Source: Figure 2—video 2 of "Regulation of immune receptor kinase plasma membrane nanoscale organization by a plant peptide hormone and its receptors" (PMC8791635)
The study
The authors image fluorescently tagged receptor kinases at the surface of Arabidopsis thaliana cells and test what the receptor kinase FERONIA (FER), the cell wall-associated LRX proteins and the peptide hormone RALF23 do to their organization and to immune signaling.

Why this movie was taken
It compares FER itself in plants with and without LRX3, LRX4 and LRX5. Epidermal cells of 5-day-old cotyledons express FER-GFP from the FER promoter; grey-white signal is FER-GFP fluorescence. Left panel (A): fer-4 mutant carrying FER-GFP, so LRX3/4/5 are present. Right panel (B): fer-4;lrx3/4/5 quadruple mutant carrying FER-GFP. No peptide treatment is mentioned. Imaging is by variable angle total internal reflection fluorescence microscopy, which shows only a thin layer at the cell surface, at 5 frames per second. The printed clock runs from 1.0 to 20.8 s; the file seems to repeat frames. Scale bar 2 µm.

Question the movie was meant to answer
How is FER-GFP distributed at the cell surface over time, and does this differ between the two genotypes?

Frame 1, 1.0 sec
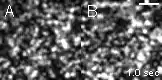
FERONIA sits in the plasma membrane of these cotyledon epidermal cells as a receptor kinase, with a malectin-like ectodomain facing the cell wall and a kinase domain in the cytoplasm. From other work, FER binds RALF peptides together with LLG co-receptors, contacts pectin, and helps immune receptors such as FLS2 assemble with BAK1. LRX3, LRX4 and LRX5 are anchored in the wall by their extensin domains and also bind RALFs, so they could tie FER's surroundings to the wall. The experiment asks whether losing them changes how FER itself is arranged and how long that arrangement lasts.

At the start, FER-GFP is unevenly distributed in both genotypes: the membrane carries crowded foci, many about half a micrometre or less across, separated by dimmer areas. Many foci are near the resolution limit, so each probably holds several receptors whose true cluster size cannot be read here. With LRX3/4/5 present, foci spread fairly evenly; without them, FER still reaches the surface and forms foci, some merging into broader bright patches beside dim areas. Those patches could reflect altered clustering, but also uneven membrane contact with the evanescent field or FER in vesicles just beneath. A single frame cannot show whether foci are stable or mobile.

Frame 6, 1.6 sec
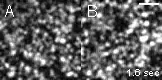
In both genotypes, most of FERONIA's surface pattern carries over from one image to the next and is lost gradually. Local patterns correlate at about 0.8 over 0.2 s and about 0.6 over 0.6 s, slightly less in the lower half of the mutant field. With LRX3/4/5 present, a bright pair in mid-field and several foci along the lower edge remain near their starting positions while dimmer neighbours drift apart, merge or fade. Without the LRXs, stacked foci beside a lasting dim area also persist, but a broad patch over a micrometre across flattens, then gives way to a branched, strand-like shape.

In other work, the receptor kinase FLS2 diffuses at about 0.005 µm²/s (PMC6601011), which would carry a receptor only about a tenth of a micrometre in this time. The patch therefore probably did not reshape through receptor diffusion alone. FER-bearing membrane moving just beneath the surface, or shifting membrane contact with the evanescent field, fits better; noise and overlapping foci probably explain much of the finer flicker. The broad patches in the quadruple mutant thus cannot be read as stable clusters, and 0.6 s shows no clear genotype difference in FER mobility.

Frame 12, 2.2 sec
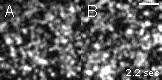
In both genotypes, FERONIA keeps a few surface sites while the signal around them is rearranged. With LRX3/4/5 present, the bright mid-field pair holds its place through 2.0 s, then one member fades by 2.2 s as two bright foci appear nearer the opposite cell edge. Without the LRXs, a focus along the lower edge stays put, while neighbouring separate foci give way over about 0.4 s to a patch roughly a micrometre wide. The branched strand seen earlier shortens into a diffuse patch, yet the dim area beside it persists.

The lower patch lasts at least two consecutive images, so it is more than single-frame noise. FER-bearing membrane gathering beneath the surface, or closer membrane contact with the evanescent field, probably explains it better than receptors diffusing together. Losing one focus within 0.2 s is too little to call endocytosis, since clathrin-coated pits in other plant cells usually last many seconds. Both panels reorganize, so a genotype difference in FER stability is still not evident.

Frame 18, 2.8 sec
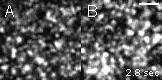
FERONIA keeps a set of sites occupied while signal turns over around them, and with LRX3/4/5 present it also appears along a line. There, at least six foci in one half of the field, including an adjacent pair and an elongated focus, stay within about 0.1-0.3 µm of their positions throughout; the other half changes only a little faster. At 2.6 s a thin oblique strand about 2.5 µm long runs from an elongated focus near the upper edge, and parts of it remain at 2.8 s. It could be a FER-bearing membrane tubule or clusters lined up on the cytoskeleton; FLS2 and BRI1 clusters elsewhere often form chains along actin (PMC5383397). A bright mid-field focus at 2.8 s lies over half a micrometre from one seen at 2.6 s, so it could be a new focus rather than a receptor cluster that moved.

Without the LRXs, several bright foci near the lasting dim area also hold their place, and two neighbouring foci beside the lower patch join into a bar by 2.4 s that remains. The patch itself persists, so my earlier doubt about broad patches was too general: this one outlasts flicker. It may be crowded clusters or FER-bearing membrane held beneath the surface. FER can therefore stay locally confined for 0.6 s without LRX3/4/5, perhaps through other wall contacts.

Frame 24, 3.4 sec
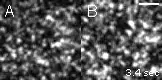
FERONIA keeps some sites occupied in both genotypes while the denser signal around them disperses or is remodelled. With LRX3/4/5 present, the oblique strand seen at 2.6 s still runs from the focus near the upper edge: by 3.0-3.2 s it is nearly 3 µm long with a second bright point at its far end. Following one path through several images argues against chance alignment and fits a membrane tubule, or clusters guided by a cytoskeletal track. The elongated lower-half focus holds its place, and the mid-field focus recurs in all four images, so it is more than a momentary flicker. By 3.4 s that focus looks stretched, with a faint curved strand about 2 µm long beside it; receptor diffusion could hardly draw that out in 0.2 s, so passing membrane is more plausible, though one image cannot decide.

Without the LRXs, the lower patch breaks into smaller foci by 3.0 s, taking with it the bar I described as remaining, while a round focus at its upper edge holds its place. The patch was therefore probably a temporary crowding of FER-bearing membrane, not one stable cluster. Foci beside the dim area persist, so confined FER sites still appear in both genotypes.

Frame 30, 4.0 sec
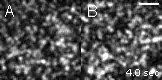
FERONIA's linear structures have different lifetimes, while several compact sites stay occupied. With LRX3/4/5 present, the mid-field focus remains in about the same place through 4.0 s, but the faint curved strand beside it weakens by 3.6 s and is then lost. The oblique strand lasts longer: its bright upper end dims, yet the line can still be followed along the same path at 3.6-3.8 s, with remnants at 4.0 s. Its material may shift along a fixed track or tubule. The lower elongated focus narrows to a point near its original position, where FER has been concentrated since 1.6 s.

Without the LRXs, a short bar reaches about 1.7 µm by 3.8 s, then is replaced by separate foci at 4.0 s. This probably reflects FER-bearing membrane passing beneath the surface, or neighbouring foci briefly blending, rather than receptors assembling and dispersing by diffusion. Of the two foci beside the dim area, the upper fades by 4.0 s while the lower holds its place but changes shape, so my grouping of them as persistent was too broad. The round lower focus and the band near the far edge remain. Both genotypes thus still combine confined FER with remodelling, with no clear difference in stability.

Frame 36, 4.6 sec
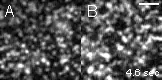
FERONIA stays concentrated at a few sites in both genotypes while their brightness and shape change. Without LRX3/4/5, the large focus in the lower half holds its place through 4.4 s, then stretches beyond a micrometre by 4.6 s. A dim site to one side of it becomes a large bright focus, and a third gains signal on the other side. The round lower focus and the dim area remain. Such rapid gains probably reflect FER-bearing membrane nearing the surface or neighbouring foci blending; receptors gathering by diffusion are less likely, and exocytosis cannot be inferred.

With LRX3/4/5 present, the compact lower focus also persists, now for 3 s. The oblique strand shows clearly again at 4.2 s on the path it has followed since 2.6 s, then breaks into separate foci by 4.4-4.6 s. A line that keeps its path for nearly 2 s while its parts brighten and fade suggests a fixed tubule or cytoskeletal track more than passing vesicles. A few foci stand out in the mutant, but typical foci cover about the same area in both genotypes (near 0.1 µm²), so altered clustering is not supported; stability does not clearly differ either.

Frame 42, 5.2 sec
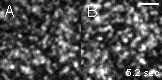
FERONIA in the quadruple mutant loses much of its broad accumulation in the lower half while several compact sites stay occupied. The stretched focus breaks into a faint mesh by 4.8 s. Its large neighbour survives that step but is gone by 5.0 s, and the haze around both dims with them. Two foci below stay bright through 5.2 s, as do two bordering the dim area. This staggered loss probably reflects FER-bearing membrane leaving the evanescent field, or flattening beneath it, while confined receptors stay put; half a second is too short to infer endocytosis.

With LRX3/4/5 present, lower-half foci also hold their places, though their outlines change. One of them has kept FER concentrated within about 0.2-0.3 µm since 1.6 s, more than 3 s, while much of the surrounding pattern is gradually redrawn. Long confinement and turnover therefore coexist in both genotypes, and neither focus size nor lifetime separates them here.

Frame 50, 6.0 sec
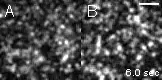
FERONIA in the quadruple mutant stays concentrated at selected sites while nearby signal is drawn into a new elongated form. A rod nearly 2 µm long appears between 5.8 and 6.0 s, overlying two separate foci visible at 5.6 and 5.8 s. It could be a FER-bearing tubule or fast-moving vesicle beneath the surface, or these foci brightening and blending; one image cannot separate them, but receptors assembling by diffusion is unlikely. The lower focus beside the dim area and another toward the far edge hold position throughout, whereas the upper one forms a broad patch by 5.6 s and disperses.

With LRX3/4/5 present, an elongated lower-half focus brightens by 5.4 s, broadens at 5.6 s and narrows again in place. One compact lower focus I counted as holding its place is lost after 5.4 s, so occupancy there is also temporary. Confinement and rapid remodelling still occur in both genotypes, giving no clear difference in FER stability.

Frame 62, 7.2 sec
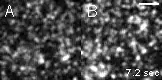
FERONIA in the quadruple mutant withdraws from the rod-shaped structure without the rod travelling, and gathers along a second bar elsewhere. The rod dims in place by 6.2 s, resolves into two main foci by 6.4 s, and loses its upper part by 6.6-6.8 s, while a focus at its lower end stays to 7.2 s. Lasting several images in one position argues against the fast-moving vesicle I suggested; a membrane tubule settling away from the surface, or a row of foci fading at different rates, fits better. In the upper half an oblique bar about 2 µm long stands out at 6.6-7.0 s and leaves a large accumulation by 7.2 s. The large focus beside the rod stays occupied throughout, and foci in the patch below brighten into a rough ring by 7.2 s.

With LRX3/4/5 present, the elongated lower-half focus rounds up and stretches again in place, so this FER site has now lasted nearly 2 s. Of the adjacent pair above it, one member is lost by 6.6 s and the other brightens at that moment before fading by 7.0 s. A curved strand shows only at 6.8 s. Long-lived and short-lived FER sites therefore occur in both genotypes; their lifetimes still do not clearly differ.

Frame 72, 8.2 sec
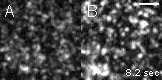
FERONIA in the quadruple mutant keeps its large accumulations in place while connections between them form and break. Two neighbouring accumulations in the upper half blend into a bar about 2 µm long by 7.6 s, then separate again by 7.8 s, with the larger one occupied throughout. Their return to separate sites argues against lasting fusion of receptor clusters; FER-bearing membrane passing beneath the gap, or brief overlap of blurred foci, is more plausible. The lower ring loses its outline by 7.6 s and becomes a dense patch by 8.2 s, probably through further crowding at the surface or membrane gathering just beneath it.

With LRX3/4/5 present, the elongated lower-half site that had lasted nearly 2 s loses its compact bright core by 7.4 s, leaving dimmer signal. Another site near the lower edge fades and brightens again, so dimming need not mean that receptors have left for good. The mutant's accumulations catch the eye partly because its whole field is about a quarter brighter; judged against each cell's own average, foci cover similar areas, apart from the dense lower patch. This does not show altered clustering.

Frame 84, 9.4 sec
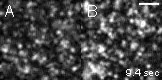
FERONIA in the quadruple mutant holds on to some sites while the crowded membrane below them fluctuates. The dense lower patch, about twice as bright as the rest of the field at 8.2-8.6 s, divides into separate foci at 8.8 s, recovers most of its signal by 9.0 s, and at 9.4 s is a looser patch crossed by an oblique streak. Its straight borders at 8.6 s are probably compression, so they say nothing about membrane domains. The large upper accumulation stays occupied throughout, now for at least 2 s, although its link to a neighbour changes. A focus above the patch blurs at 8.8 s and is compact again by 9.2 s in the same place. Losses that reverse within 0.2-0.4 s probably mean receptors remain near the site while membrane depth or local crowding changes, rather than being removed and replaced.

With LRX3/4/5 present, the lower-edge site likewise dims and brightens within about 0.3 µm of its position, and so has been used for over a second. Several compact foci stand out at 9.4 s. Recurring occupancy is therefore shared by both genotypes.

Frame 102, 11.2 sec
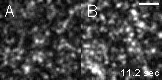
FERONIA in the quadruple mutant partly leaves a crowded area and then reoccupies it. The lower patch opens into separate foci by 10.2-10.4 s, then a compact bright centre returns at 10.6 s and becomes an oblique bar about 1.5-2 µm long by 11.0-11.2 s. A site that refills within 0.2 s probably reflects membrane moving in and out of the evanescent field, or receptors re-crowding locally, more than new delivery. The large upper accumulation stays in place, now for nearly 4 s, whereas the focus above the patch, which had recovered at 9.2 s, fades by 10.6 s.

With LRX3/4/5 present, the compact lower-edge focus holds within about 0.2 µm throughout and has been occupied since 8.2 s, about 3 s, so long-lived FER confinement is shared by both genotypes. A strand about 3 µm long becomes continuous at 11.2 s, after a short segment and a separate bright point on its path at 11.0 s. Joining up within 0.2-0.4 s is too fast for receptor diffusion; it could be a FER-bearing tubule nearing the surface, or foci aligned along the cytoskeleton. Typical focus areas remain alike in the two genotypes, so neither clustering nor stability clearly differs.

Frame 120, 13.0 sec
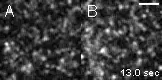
FERONIA in the quadruple mutant leaves two long-used sites and becomes concentrated at another. The lower bar rounds up at 11.4 s, then thins into scattered signal. The large upper accumulation, occupied for about 5 s, is still bright at 12.4 s and is largely gone from 12.6 s, so its confinement was long but temporary. Above the former bar, two large foci stand out by 11.8 s; one fades, while the other stays within about 0.2 µm through 13.0 s. That anchored focus grows a curved tail at 12.6 s, nearly 2 µm long overall, then keeps only a stub. A FER-bearing tubule brushing past a fixed site is plausible, as are aligned foci blending.

With LRX3/4/5 present, the strand follows much the same path from 11.2 s to 13.0 s, and at 12.0-12.4 s a side branch nearly 2 µm long joins its lower end. A kept path argues against chance alignment, and the branching fits cortical ER, although FER clusters along crossing actin filaments could look alike. The lower-edge focus loosens at 12.4 s and is bright again at 12.8 s, so this site has held FER for nearly 5 s, about as long as the mutant's upper one. FER lifetimes thus look comparable in the two genotypes.

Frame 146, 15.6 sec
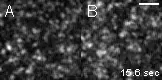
FERONIA in the quadruple mutant gives up one confined site and builds up at others nearby. The anchored focus broadens at 13.4 s and is lost by 13.8 s, when a curved chain of foci about 2 µm across shows briefly elsewhere, perhaps cortical membrane beneath the surface. A short bar then brightens from 14.2 s and shifts only about 0.3 µm while changing orientation through 15.6 s, so it is more than flicker. A neighbouring site condenses from a streak into a focus by 14.6 s, broadens at 15.0 s and has dispersed by 15.6 s. A bright accumulation returns within about 0.3 µm of the lost focus, which could mean a lasting preferred site or a chance new cluster.

With LRX3/4/5 present, one focus alternates between compact and paired shapes within about 0.2-0.3 µm throughout, suggesting close receptor groups held locally. The long strand still shows on its old path at 13.4 s, more than 2 s after it formed, and is no longer traceable by 14.2 s. Accumulations in the mutant are not larger than those where the LRXs are present, and the lifetimes overlap, so LRX loss does not visibly abolish confinement.

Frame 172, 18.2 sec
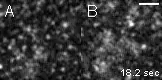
FERONIA in the quadruple mutant shifts from several large accumulations to diffuse signal dotted with compact foci. The large lower accumulation spreads out by 16.0 s, and the focus above the diffuse region dims in place over about a second. A new bright focus stands out by 17.2 s and stays within about 0.3 µm through 18.2 s, so confined FER sites still form without LRX3/4/5. Contrast is now clearly lower in the mutant than in the other cell. Dispersed receptors or FER-bearing membrane just beneath the surface could cause this haze, but so could a slight change in focus or illumination depth over one cell, so it cannot be assigned to LRX loss.

With LRX3/4/5 present, one site stays bright through 16.4 s, weakens by 16.8 s, is lost at 17.2 s and regains a focus within about 0.2 µm by 18.2 s. A second brightens from 16.4 to 17.2 s, dims by 17.8 s and partly returns nearby. Receptors may linger at preferred sites as local crowding or membrane depth changes, though chance reoccupation is possible in such a dense field. Foci remain similar in area in the two genotypes.

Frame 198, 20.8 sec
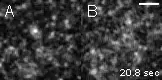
FERONIA ends the recording with long-held sites in both genotypes, and the brightest compact accumulation, judged against its own field, now lies where LRX3/4/5 are present. There, one site brightens at 18.4 s, spreads into a short bar by 19.0 s, then shifts between compact and clustered shapes, mostly within about 0.2-0.3 µm, before forming a round focus about 0.7 µm across at 20.8 s. Local receptor crowding or membrane nearing the surface could brighten it. Large accumulations are therefore not a feature of the mutant alone.

In the quadruple mutant, a bright focus in the upper half stretches and dims but stays within about 0.3 µm for the full 2.6 s, whereas another below it is lost by 18.6 s. The diffuse signal shifts into a broad band by 20.4 s, then a looser mesh, probably FER-bearing membrane moving beneath the surface or a change in imaging depth. Confinement thus persists without LRX3/4/5; subtler differences would need measurements across many cells.

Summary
FERONIA, a receptor kinase linking wall and RALF peptide sensing to immune receptor assembly, forms foci about 0.3 µm wide, near the resolution limit, at the epidermal surface in both genotypes. Its pattern fades gradually: over 0.2 s it correlates at about 0.7, and just over half of the brightest foci have a partner within 0.2 µm, against about a tenth by chance; after 2 s about a fifth do. Long-held sites occur in both. With LRX3/4/5 present, one lower-half site stays occupied from 1.6 s to at least 6.2 s and a lower-edge site from 8.2 to 13.2 s; without them, one large accumulation lasts about 5 s and is lost at 12.6 s. Strands also occur with LRX3/4/5 present: one of nearly 3 µm keeps its path from 2.6 to 4.4 s, and a branched one of about 3 µm from 11.2 to 13.4 s. The mutant shows 2 µm bars (6.0, 6.6-7.0 and 7.6 s) and a lower patch that thins and refills (8.6-11.2 s).

Local confinement probably holds receptors at some sites, while membrane moving just beneath the surface probably explains many rapid changes. Both panels lose about 40% of their brightness, probably by photobleaching, so late losses of foci need not mean that receptors left. Endocytosis and exocytosis cannot be identified.

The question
The movie answers partly. FERONIA reaches the surface, forms foci and stays locally confined with or without LRX3/4/5. Typical focus area (about 0.1 µm²) matches between the cells in each quarter of the movie, and linked foci last equally long on average (0.44 s), with about 2% exceeding 2 s in each. The mutant's brighter-looking accumulations partly reflect a brighter field. Two small differences remain: pattern memory over 2 s is slightly lower without the LRXs (correlation 0.28 versus 0.35, with parts of the two fields overlapping), and the mutant becomes hazier after about 14 s. Both could be cell-to-cell variation or a change in imaging depth. With one field per genotype, a modest effect cannot be excluded; the comparison needs many cells.

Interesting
1. The strands with LRX3/4/5 present (2.6-4.4 and 11.2-13.4 s) are very probably real, because each keeps its path. Cortical ER would explain the side branch, but FER-GFP inside wild-type cells is reported as negligible (PMC4458842), and other receptor kinase clusters line up along actin (PMC5383397), so identity is open. Imaging FER-GFP with ER and actin markers, with and without actin disruption, would decide.

2. Some sites dim and refill nearby (mutant patch, 8.6-11.2 s; LRX-containing cell, 16.4-18.2 s). They could be preferred sites set by wall contacts or cortical cytoskeleton. Confidence is low for any single site, since chance reoccupation is possible in a dense field. Recurrence could be compared with randomized positions, then after pectin or cytoskeleton perturbation, alongside a plasma membrane marker to report membrane depth.

3. Confined sites persist without LRX3/4/5, although LRX proteins can bind FERONIA's ectodomain directly (PMC7357788), so other tethers, such as FERONIA's own pectin contacts, could hold them. I am fairly confident that sites persist, but the mechanism is a guess. Single-particle tracking of FERONIA lacking its malectin-like domain, in both genotypes, would test it.

